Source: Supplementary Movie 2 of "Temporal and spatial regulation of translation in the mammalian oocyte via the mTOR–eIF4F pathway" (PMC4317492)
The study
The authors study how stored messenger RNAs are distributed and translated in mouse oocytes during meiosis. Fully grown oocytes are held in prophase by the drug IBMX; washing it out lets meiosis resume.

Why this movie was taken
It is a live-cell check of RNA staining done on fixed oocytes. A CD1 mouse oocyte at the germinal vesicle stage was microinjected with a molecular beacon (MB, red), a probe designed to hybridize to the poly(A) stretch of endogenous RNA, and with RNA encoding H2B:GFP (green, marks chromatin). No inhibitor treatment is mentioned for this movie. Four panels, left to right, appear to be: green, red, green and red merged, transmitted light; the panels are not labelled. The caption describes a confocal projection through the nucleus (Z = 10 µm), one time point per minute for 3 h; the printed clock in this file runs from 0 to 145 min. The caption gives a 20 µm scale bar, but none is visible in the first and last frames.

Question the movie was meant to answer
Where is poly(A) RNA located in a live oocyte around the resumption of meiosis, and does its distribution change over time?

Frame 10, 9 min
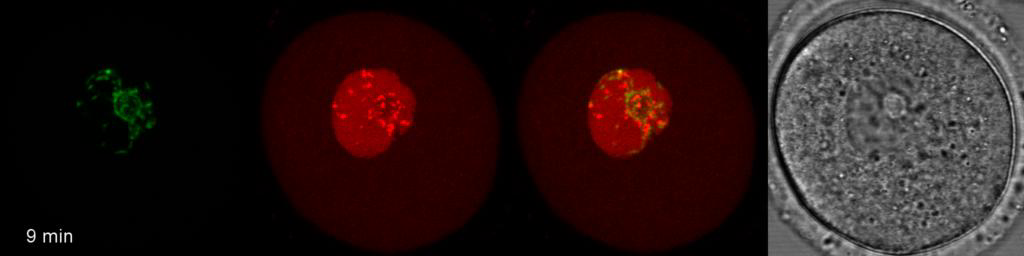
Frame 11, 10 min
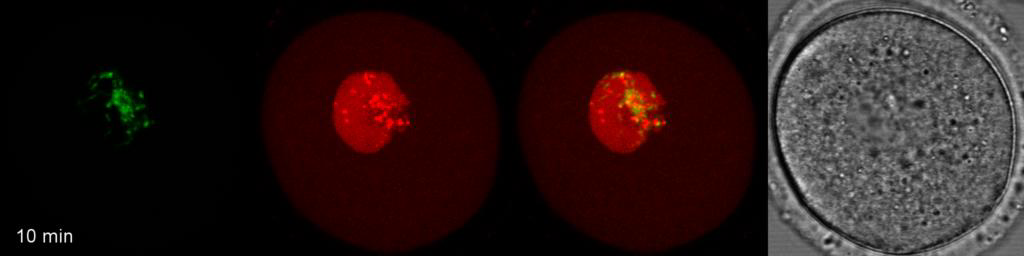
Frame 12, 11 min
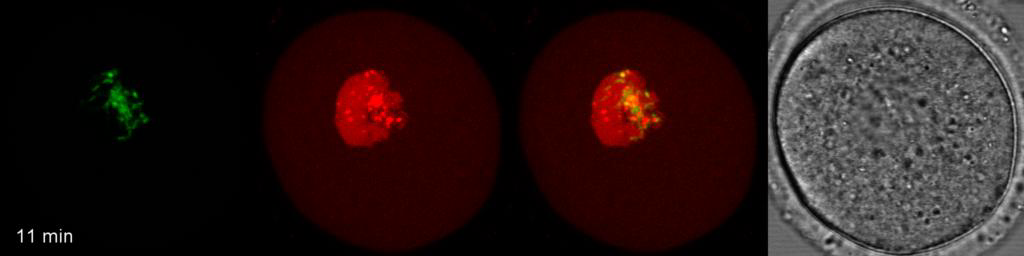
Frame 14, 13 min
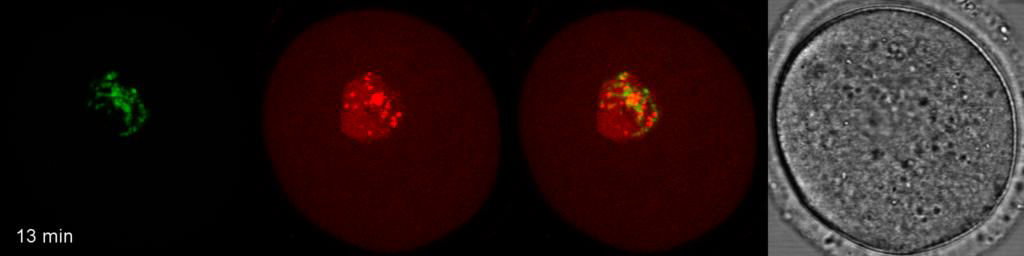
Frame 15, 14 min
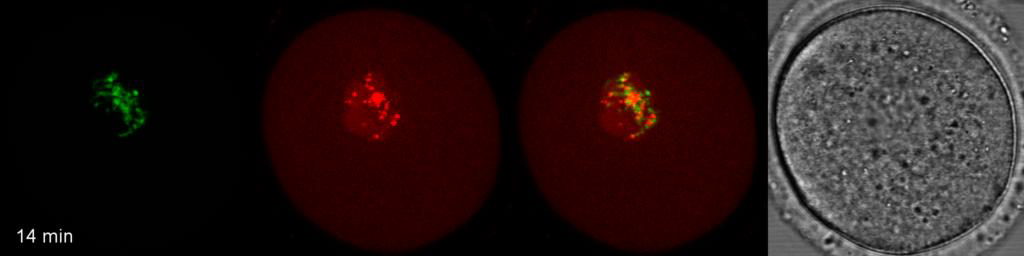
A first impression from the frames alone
Nuclear contents seem to be lost first from the cleft and chromatin side. Seen: from 10 to 12 min the small lobe beside the cleft loses diffuse beacon and its outline becomes ragged while its foci remain, yet the chromatin-poor part is still bright with a smooth edge. At 13 min the chromatin-poor part is the main remaining compartment, and it is the last to empty. Inference: the envelope may fail locally at the cleft, where force and envelope-attached chromatin coincide, before the rest. In other systems microtubules or actin can start envelope rupture at one site. A lobe occupying less of the 10 µm slab would also look dimmer.

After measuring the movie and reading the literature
Mouse egg nucleus empties from one side first
In the one living mouse egg cell filmed, as the nucleus broke down, the diffuse RNA-probe glow faded on the side with the nucleolus and a fresh infolding two to three minutes before it faded on the opposite side; whether the nuclear envelope opened there first was not tested.

The germinal vesicle, the large nucleus of the immature egg cell, breaks down within minutes once meiosis resumes. The question is whether it opens everywhere together or from one place. What would decide it, an envelope marker, dextran entry or a full-depth stack, does not exist for this cell, and there is one oocyte (1 of 1).

What is seen is firm. From 7 min a cleft cuts into the lower right of the nucleus; the nucleolus and most chromatin lie in the lobe above it. At 9 min the diffuse beacon is nearly equal in lobe and opposite side (128 and 133). By 11 min it is 80 and 160, at 13 min 62 and 92, and by 14 min both are near background. With a permissive outline, a band that follows the edge falls on the right to 0.33 of body level by 12 min and stays at 0.87 or more on the left; a stricter outline gives a smaller deficit. The lobe edge blurs from about 3 to 11 pixels while the left edge stays sharp. Drift, bleaching and repeated frames cannot make two halves of one frame diverge.

The reading I favour, at 0.55, is that the barrier opened first along the lobe while the rest kept a boundary for two to three minutes. Beacon rises in the far cytoplasm over the same minutes. A ring just outside the moving edge rises somewhat earlier at the upper right and the cleft side than at the left, but a ring at fixed distance shows no lead at the cleft. Leakage direction is therefore not established, and rupture at the cleft itself, or by any force, is untested.

Several measurements favour the main rival, a change of shape. Foci in the lobe fall from seven to two between 9 and 12 min, although those left keep full brightness. The nucleus loses 27% of its area while the remaining body brightens by 23%, and the nucleolus vanishes at 8-10 min. One 10 um slab cannot separate thinning from leakage.

It is not shown to repeat. The other movie is a fixed z-stack, and the other beacon oocyte in Fig. 7b keeps signal partly inside its chromatin ring. The paper does not describe or plot the order of emptying.

Wave-like regional rupture is established in starfish oocytes. In mouse oocytes, lamina irregularities are reported especially over the chromatin-surrounded nucleolus, and dynein adaptor gathers at envelope infoldings. What is left as new is one live mouse example of the order.

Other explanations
1. Geometry: the lobe thins, retracts or leaves the 10 um slab as the nucleolus collapses and chromatin pulls in (0.3). For: right edge moves inward, lobe foci 7 to 2, nucleolus gone at 8-10 min, body brightens as area falls. Against: remaining foci at full peak, edge blurs as well as dims, and beacon reaches the cytoplasm at the same time. Full-depth stack needed; cannot be run. Projection type not stated.
2. Uniform opening with different binding (0.1): beacon held by RNA in the body empties late. For: poly(U)20 beacon on poly(A) RNA. Against: body edge stays 3-5 px sharp to 12-13 min; foci in the lobe hold beacon most strongly.
3. Exclusion by condensing chromatin or collapsed nucleolus (0.05). Against: the lobe boundary itself is lost.
4. Bleaching, whole-cell drift, repeated frames: rejected as the cause, since two halves of the same frame diverge.

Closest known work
Nearest: PMC7028370 (opened, passages): starfish oocytes; rupture begins near the nuclear equator and spreads as a wave while other regions are intact. Same: regional, progressive opening within minutes. Differs: species, actin shell, direct dextran and membrane evidence, site not tied to chromatin.
PMC11503394 (opened, passages and sections 5-6): mouse oocytes; lamina irregularities with microtubule-organizing centres especially over the karyosphere, and a collapsing lamina. Same side of the same nucleus; fixed cells, no order of content loss. It also holds that macromolecules cross the envelope well before visible breakdown, which speaks against reading beacon loss as first permeability.
PMC4501430 (opened, passages): live mouse oocytes; dynein stretches microtubule-organizing centres, adaptor enriched at envelope invaginations; rupture site not given in the passages read.
PMC10338514 (opened, passages): somatic prophase, inward envelope fluctuations tied to chromatin condensation.
PMC5440411 (opened, passages): actin contributes to but is not essential for mouse GV breakdown.
PMC6739377 (opened, passages): RNA in oocyte nucleus then spindle, no emptying time course.
Left as new: one live mouse example of side-to-side order of content loss, with the nucleolus side first.

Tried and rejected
Plume test, three versions: unregistered ring favours the top; registered ring gives top excess that is partly static and nothing special at the cleft; ring following the edge gives a modest lobe- and cleft-side lead. They disagree, so leakage direction is not established. 
Foci as proof that the lobe stays in the slab: weakened, since lobe foci fall from 7 to 2. 
Body brightening as proof of a sealed contraction: not accepted, a height change does the same. 
Merged panel: same data, not a repeat. 
Chromatin centroid: corrupted by clock text, dropped.

